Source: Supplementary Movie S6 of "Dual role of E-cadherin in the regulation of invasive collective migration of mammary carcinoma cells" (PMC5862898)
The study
The authors film several epithelial and cancer cell lines plated sparsely in culture, compare how the cells move and contact one another, and change the level or activity of the cell-cell adhesion molecule E-cadherin to test its role. Much of the work uses 4T1 mouse mammary carcinoma cells.

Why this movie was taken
It uses a different line, H1299 human non-small cell lung carcinoma cells, which normally lack E-cadherin. The cells stably carry a tetracycline-inducible E-cadherin construct, switched on with doxycycline. Left panel ("H1299 con"): no doxycycline. Right panel ("H1299 2uM DOX"): 2 µM doxycycline. Cells were cultured for 24 h under these conditions before filming. Imaging is phase contrast with a 10x objective; there is no fluorescent marker, so E-cadherin itself is not visible. One frame every 5 min, from 0 to 495 min, with the clock printed at top left. Scale bar (bottom right) 50 µm.

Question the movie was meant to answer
Does inducing E-cadherin in cells that normally lack it alter their shape, their contacts with neighbours or the way they move, and if so how?

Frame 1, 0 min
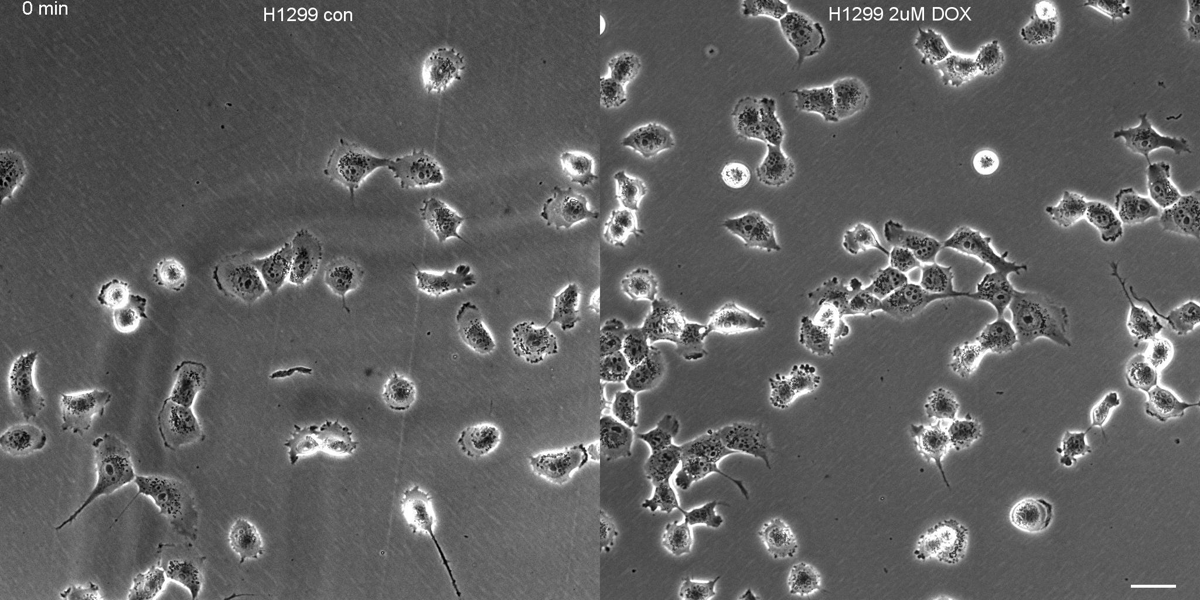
H1299 cells are lung carcinoma cells that crawl individually. Actin polymerisation pushes out a flat lamellipodium, adhesions to the substrate give it traction, and myosin contraction pulls in the rear. They normally lack E-cadherin, whose extracellular domains bind E-cadherin on a neighbour while its tail links through catenins to actin, so inducing it could hold touching cells together and redirect their protrusions. The movie tests whether that happens, although the protein itself is invisible in phase contrast.

After 24 h with or without doxycycline, both populations are attached and many cells are polarised. Untreated cells are mostly single: several have a broad front with dark, probably ruffling edges, and a few trail long, thin tails that look like slow-to-release rears. Yet some form pairs and a row of three with close borders, so contact alone does not require induced E-cadherin; other adhesion molecules, perhaps N-cadherin, may contribute. Doxycycline-treated cells more often sit in chains and compact islands, with protrusions mainly on free edges, as expected if E-cadherin stabilises contacts. This field is also more crowded, however, which by itself raises encounters. Rounded, bright cells in both panels may be dividing or loosely attached. Whether contacts last, and how cells move, needs the later frames.

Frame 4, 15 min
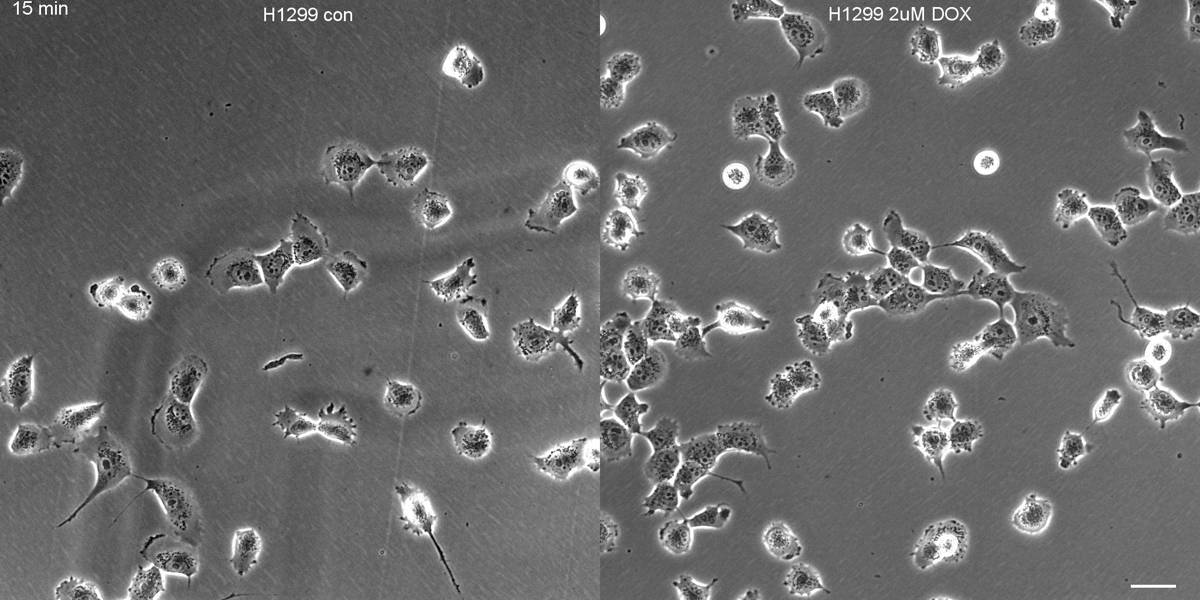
Control cells keep rebuilding their leading edges, so direction and contacts shift within minutes. Dark ruffles fold up, vanish and reappear elsewhere on one cell, as expected when Rac- and Arp2/3-driven actin assembly outpaces adhesion to the substrate. Two single cells turn their ruffling fronts toward each other and just touch by 15 min. Beside another touching pair, a dark protrusion appears at 10 min and reaches almost a cell length by 15 min. Near the panel edge, a cell spreads a broad lamella and then draws in its opposite, tapered end, probably by myosin contraction. A mirror-image pair stays joined only by a narrow neck; they may be recent daughters.

Doxycycline-treated cells also ruffle and change shape, so motility machinery is active, but the large islands keep almost the same neighbours. This fits stabilised junctions, though crowding also limits free edge. Fifteen minutes is too short to judge persistence.

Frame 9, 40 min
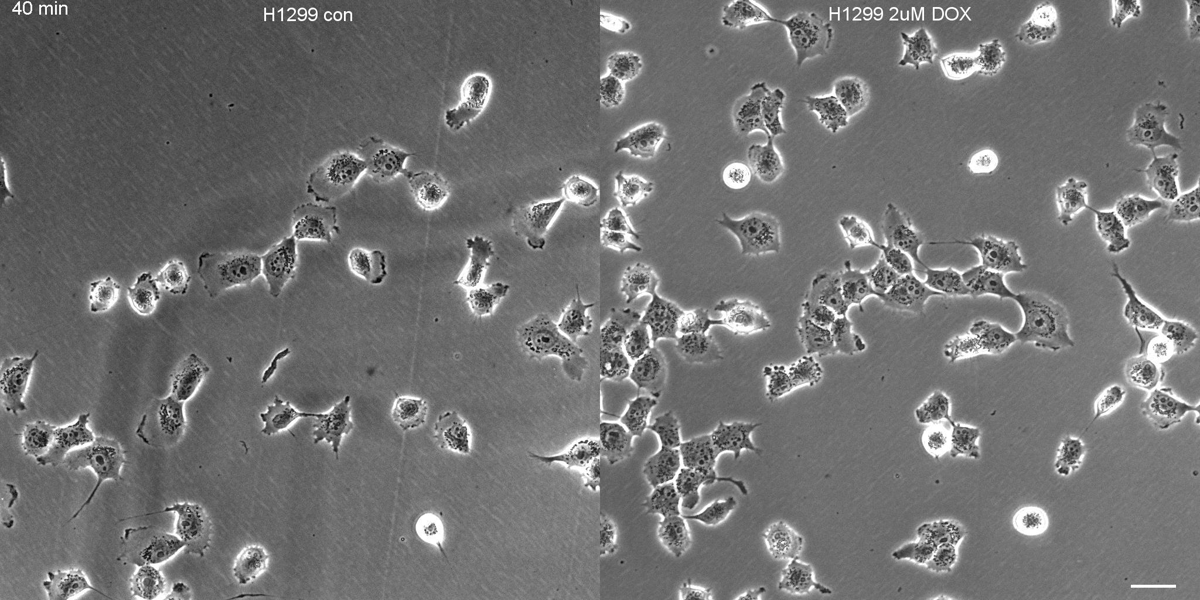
Control cells turn contact into redirection more often than into lasting attachment. After two cells meet, the lower one loses the ruffle it had pushed against its neighbour and builds a new one to the side by 30 min, while the upper cell extends the opposite way. This resembles contact inhibition of locomotion, in which contact locally suppresses Rac-driven protrusion, though they still touch at 40 min. A single cell that had brushed the end of the row of three crawls off by 35 min, its ruffling front facing away, while the row itself stays joined. Contacts also form: a linked pair draws together and meets a third cell. The mirror-image pair pulls apart, stretching its neck into a thread, which supports recent daughters.

Doxycycline-treated islands mostly keep their members while shapes and gaps change, consistent with stabilised junctions, but one cell appears to detach from a trio near the top.

The long-tailed control cell retracts and rounds within about 20 min, as do two treated cells, one still touching its neighbours. This is probably mitotic rounding; division would confirm it.

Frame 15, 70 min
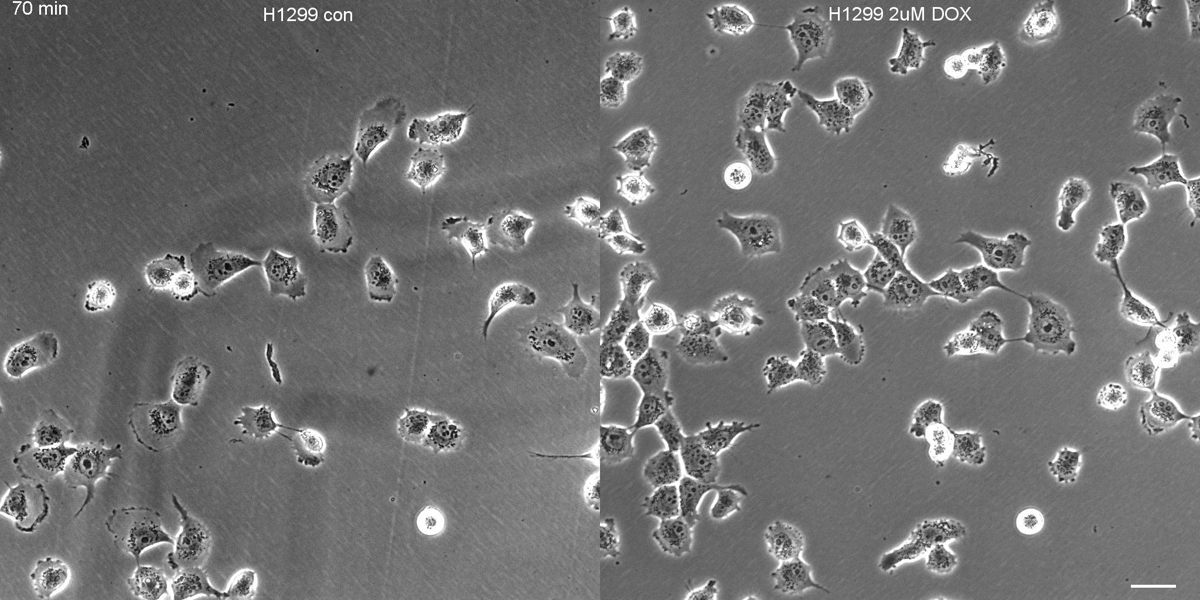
Control cells now complete the turn from contact to departure. The pair still touching at 40 min lets go by about 55 min: the lower cell crawls off dragging a narrow tail, while the upper one advances and meets another cell, whose own tether to a neighbour has given way. Such tethers probably break as traction at the new front outpulls weak junctions. Contacts form as readily as they break, so the control chain reshuffles, although two neighbouring cells join by 50 min and remain together.

Doxycycline-treated cells exchange partners less. The central island keeps most members while cells slide and stretch within it, and two left-hand islands link up, consistent with adhesion resisting traction. It is not absolute: one cell leaves a right-hand chain.

The rounded treated cell within a trio narrows into two lobes, supporting mitosis, without losing its neighbours. An isolated rounded cell in the upper treated field pinches in two by 45 min, and its daughters bleb and send out dark, branched processes by 60-70 min, probably as they begin to respread.

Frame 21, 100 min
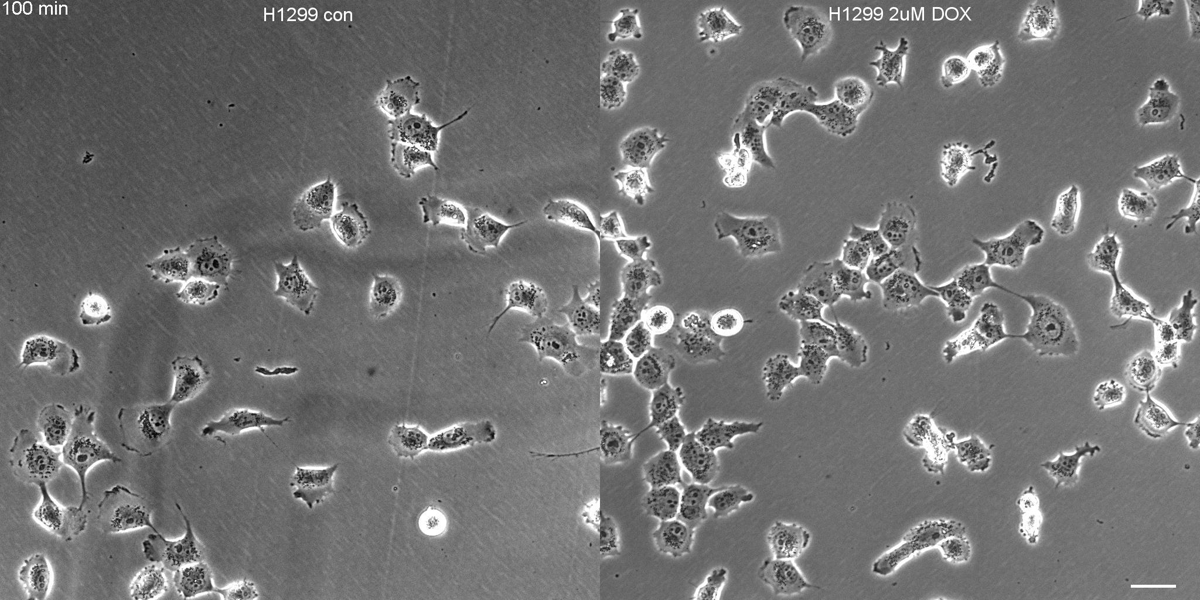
Control cells keep exchanging partners as traction breaks thin tethers. The upper chain cell advances, stretches its rear to a thread, loses it by about 85 min and joins a nearby pair; another cell leaves its right-hand neighbour and settles into a trio. The mirror-image pair also separates by 90 min after its rounded member respreads. Yet several pairs stay touching, one while its free cell ruffles and elongates outward, so brief contacts are not the rule for every cell.

Doxycycline-treated clusters merge more than they split: the upper groups join into an arc, and the thin link to the large cell beside the central island persists. This fits induced E-cadherin resisting traction, although another cell leaves the right-hand chain.

An isolated rounded treated cell divides by 85 min. Another, beside the upper group, elongates and blebs violently from 90 min without clearly splitting, as if its cortex were contracting unevenly on leaving mitosis. The control rounded cell has not divided. The dark branched processes beside the treated cell that divided near 45 min remain joined to its daughters by a stalk, so they are probably its own retraction fibres or processes.

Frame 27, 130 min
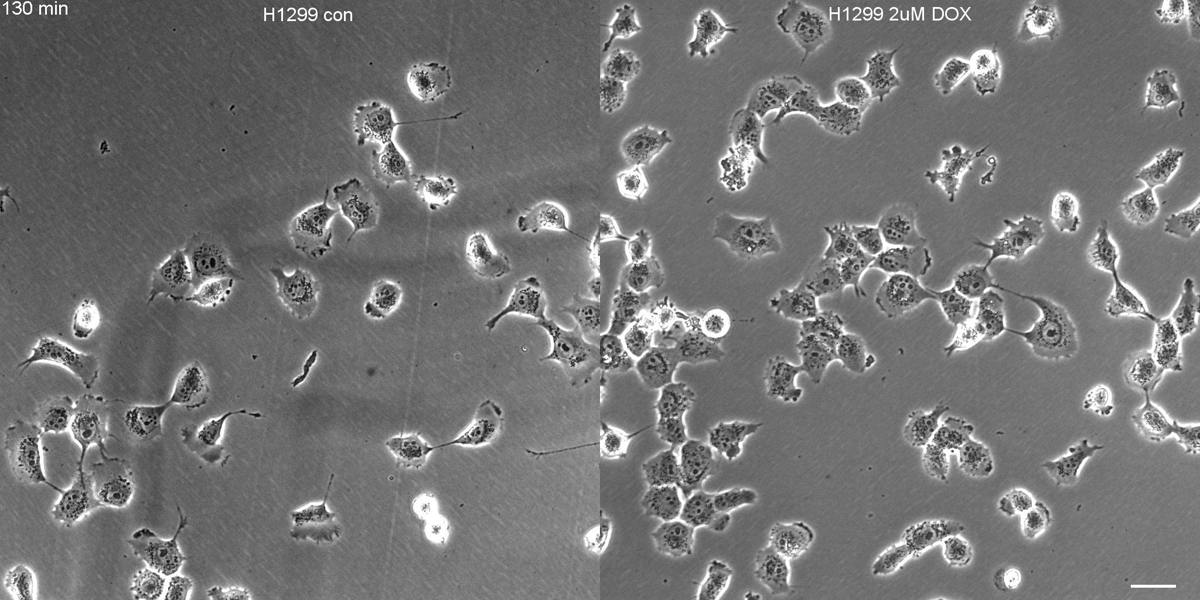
Control cells still treat contacts as temporary, because each partner's new leading edge pulls it away. The right-hand pair in the upper field splits by about 110 min. One cell ruffles toward the upper chain and reaches it by about 125 min while the other crawls the opposite way. The top chain cell leaves alone, and a lower-left cell quits one group and joins another. The pair that seemed durable at 100 min now hangs by a thread, as its free cell keeps ruffling outward, so its contact was weaker than I suggested.

Doxycycline-treated cells gain partners and lose few. The upper arc recruits a neighbour, an elongated cell joins the cluster beside the central island, and the large cell's stretched link holds. This fits induced E-cadherin anchoring junctions to actin, though crowding also favours encounters.

A rounded control cell divides by 130 min, confirming mitosis there. A rounded cell in the treated left island divides from about 115 min without its daughters leaving. The isolated treated daughters respread in contact.

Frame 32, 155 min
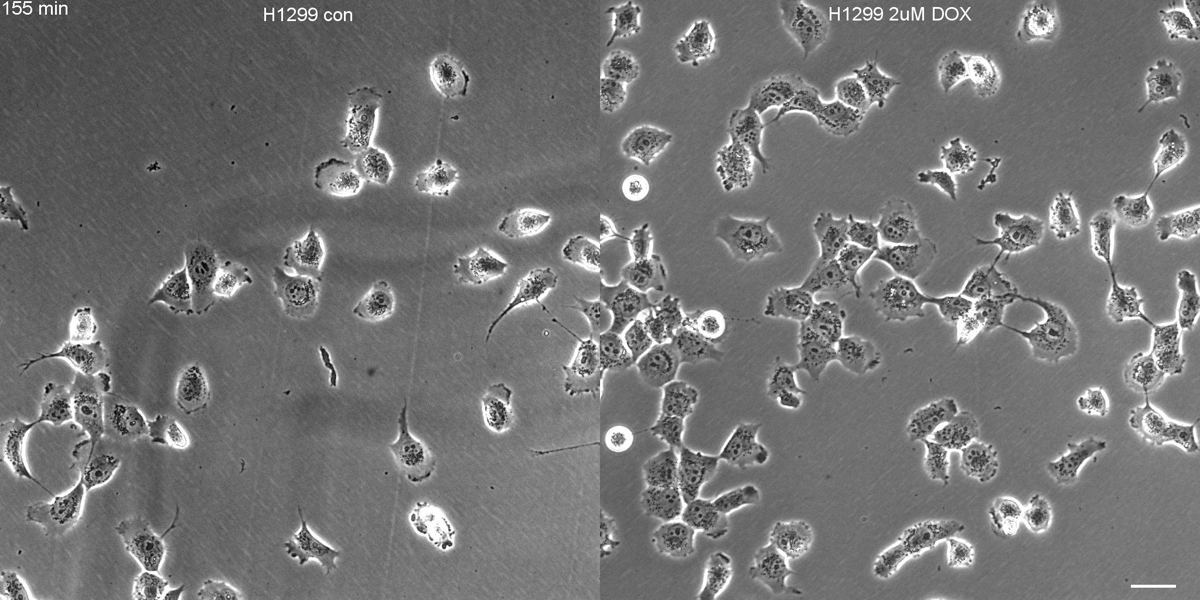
Control cells continue to swap neighbours as traction at new fronts outpulls their junctions. One upper pair separates by about 140 min: one partner crawls up to join the pair above by 145 min, while the other settles against the cell below. The thread linking the lower-right pair breaks by 140 min, and its outer cell moves away. A left-hand pair joined since filming began parts by 155 min as its neck gives way, so even uninduced contacts can last some two and a half hours. Another right-hand pair is drawn into a beaded tether that still holds, so cell bodies can part well before their last adhesion or membrane link fails. The new control daughters remain together as they begin to respread.

Doxycycline-treated groups keep most members while changing shape. Daughters in the left island flatten without leaving, and the blebbing cell at the arc's end calms against its neighbour as one body, consistent with E-cadherin junctions surviving or rapidly re-forming after rounding. Adhesion still has limits: a right-hand pair stretches to a thin link, and a cell at the central island's lower edge appears to separate. Two treated cells on the left round fully by 140 min, probably entering mitosis, though neither has divided.

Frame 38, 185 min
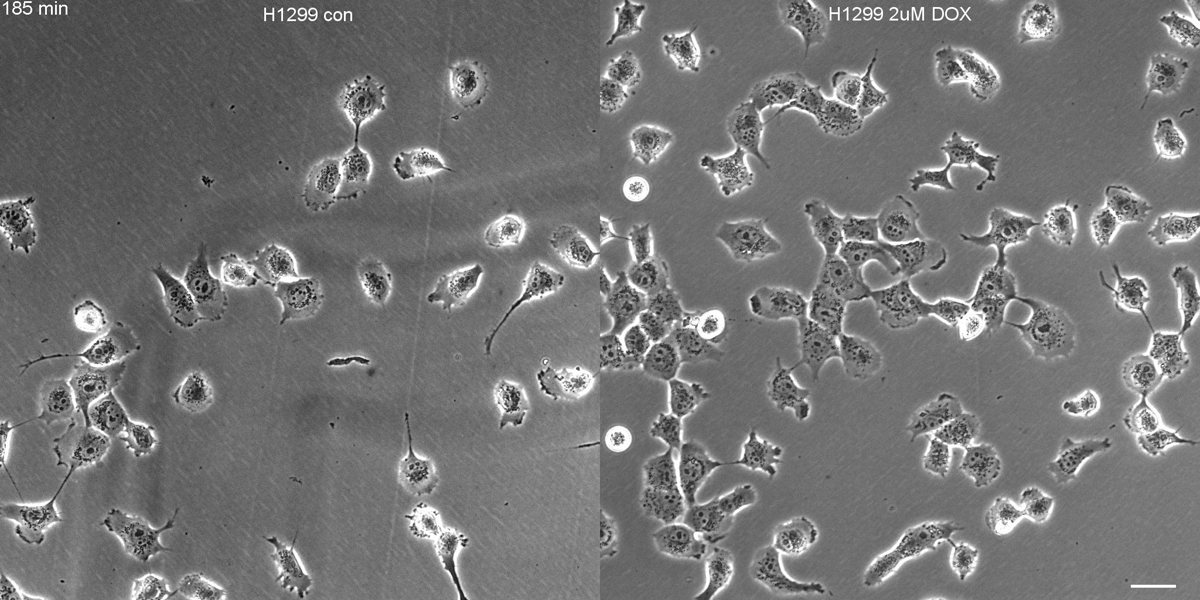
Control cells keep crawling apart faster than their contacts can strengthen, and the last link is a stretched neck. The top cell of the upper trio advances from about 165 min and thins its rear to a thread still intact at 185 min, while the two cells behind flatten against each other. The right-hand beaded tether fails between 180 and 185 min. Contacts also form: one cell of the middle pair turns its ruffling front toward the neighbouring trio and reaches it by about 180 min. One new daughter stretches away but still touches its sister.

In the doxycycline-treated field, the central island and its link to the large cell endure while cells bow around a widening gap, as if junctions transmit tension. The right-hand chain instead loses two stretched links by about 175 min, though one released cell keeps a new partner, so induced E-cadherin probably slows separation rather than preventing it.

The two treated cells rounded on the left remain undivided after 45 min. The control cell that divided at 130 min had been round for about 90 min, so mitosis remains the likeliest reading.

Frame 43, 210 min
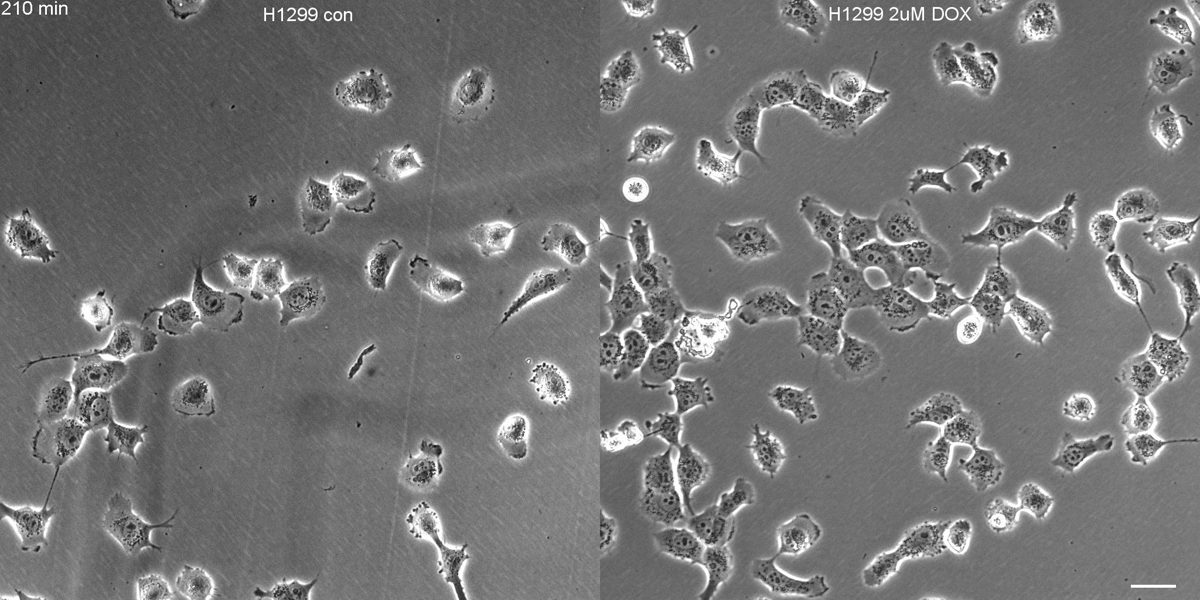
Control cells again lose links to rear traction and rebuild them at new fronts. The upper trio's thread breaks by 190 min, leaving the two rear cells paired. In the middle pair, the left cell spreads a ruffling lamella toward the lower-left group and touches it by about 205-210 min. The long-tailed cell shortens its tail as its body advances, probably through myosin contraction and adhesion release.

Doxycycline-treated cells keep the central island together while its gap narrows into a small enclosed space. The branched cell to its right gains a neighbour by about 195 min, yet its link to the cells below is now a thread. A spiky cell also loses its tether to the lower-left group by 195 min, so junctions still yield to traction.

One isolated rounded cell on the treated left divides by 195 min, about 55 min after rounding, which supports mitosis; another remains round. The rounded cell at the left island's edge elongates, then blebs violently from 200 min, in either abnormal cytokinesis or death.

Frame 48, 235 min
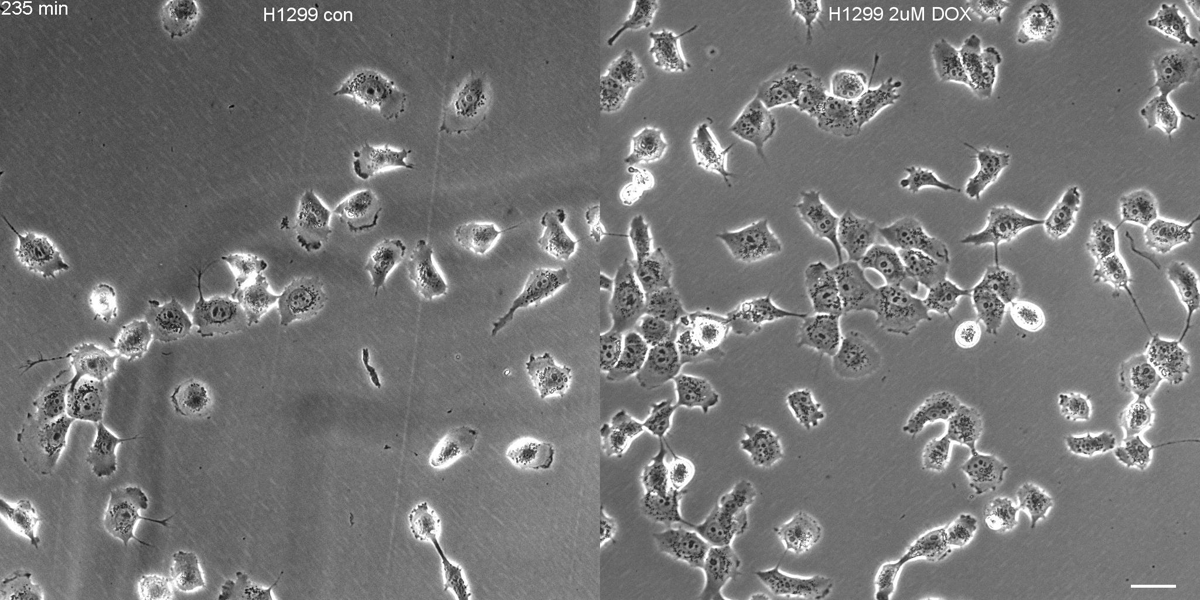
Control cells keep repolarising. The long-tailed cell shortens its tail until about 225 min, then sends a process with a dark tip back along the same path by 235 min. This end was therefore not simply a retracting rear; the cell probably switches between competing fronts. Two lower-right cells swing their ruffling lamellae to new sides and crawl. The lower-left group loses its thread to the cell below by about 225 min, but cells bridging it to the middle group form a longer chain, so uninduced cells can also assemble chains.

Doxycycline-treated cells keep the central island, yet its left-hand cell shifts toward the left island, thinning its link to a thread. The upper-right pair's tether breaks by about 220 min, while two far-right cells join.

The isolated round treated cell pinches into two lobes by 235 min, some 95 min after rounding, about as long as the control cell that divided at 130 min. Two others round up beside neighbours, probably entering mitosis without leaving. Violent blebbing at the left island's edge subsides, making death less likely, though two daughters are not clearly resolved.

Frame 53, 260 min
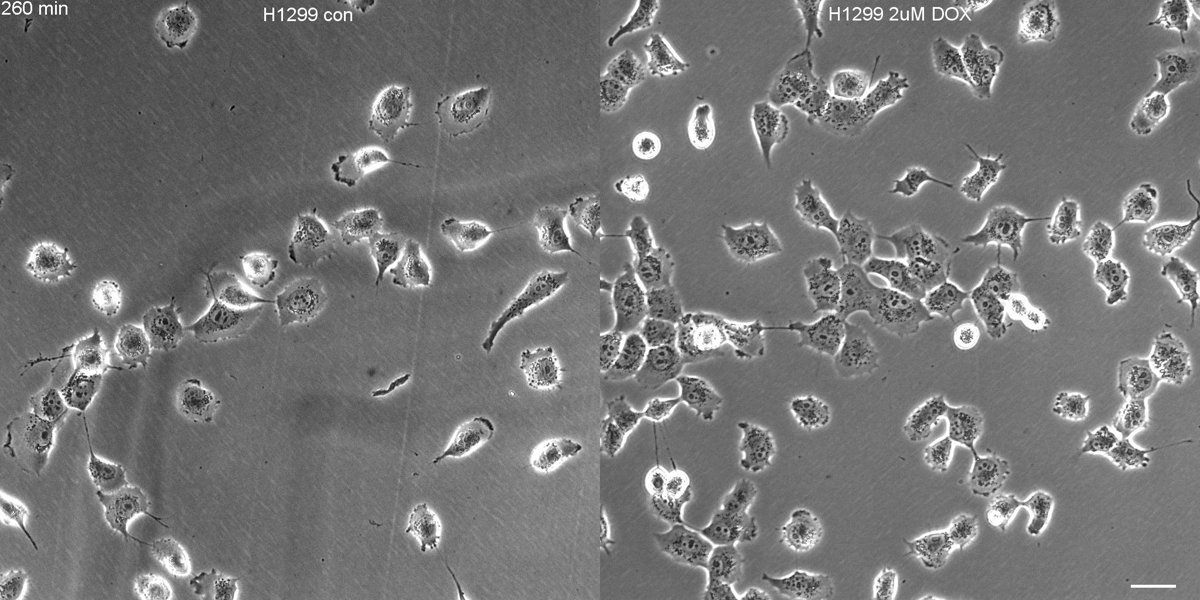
Control cells again show traction making and breaking contacts. One cell crawls out of the lower-left group, drawing its rear link into a thread, and meets the cell below by about 250 min. The two upper-middle pairs converge into a loose cluster, while the lower-right pair's tether fails by 255 min. The long-tailed cell extends its reversed process until about 250 min and then holds it, supporting competing fronts.

In the doxycycline-treated field, the cell bridging the left and central islands pulls into the left island, yet its thread to the central one holds. The upper arc loses the once-blebbing cell at its end by about 245 min but gains another from above by 260 min. Other junctions yield: a right-hand tether and the lowest link of a bottom chain part by about 255 min.

Both treated cells that rounded beside neighbours divide, the lower-left one by 250 min, still linked by threads to cells above, and the right-hand one by 260 min. The two lobes of the isolated treated cell draw into one blebbing mass, so the daughters either overlap or failed to separate.

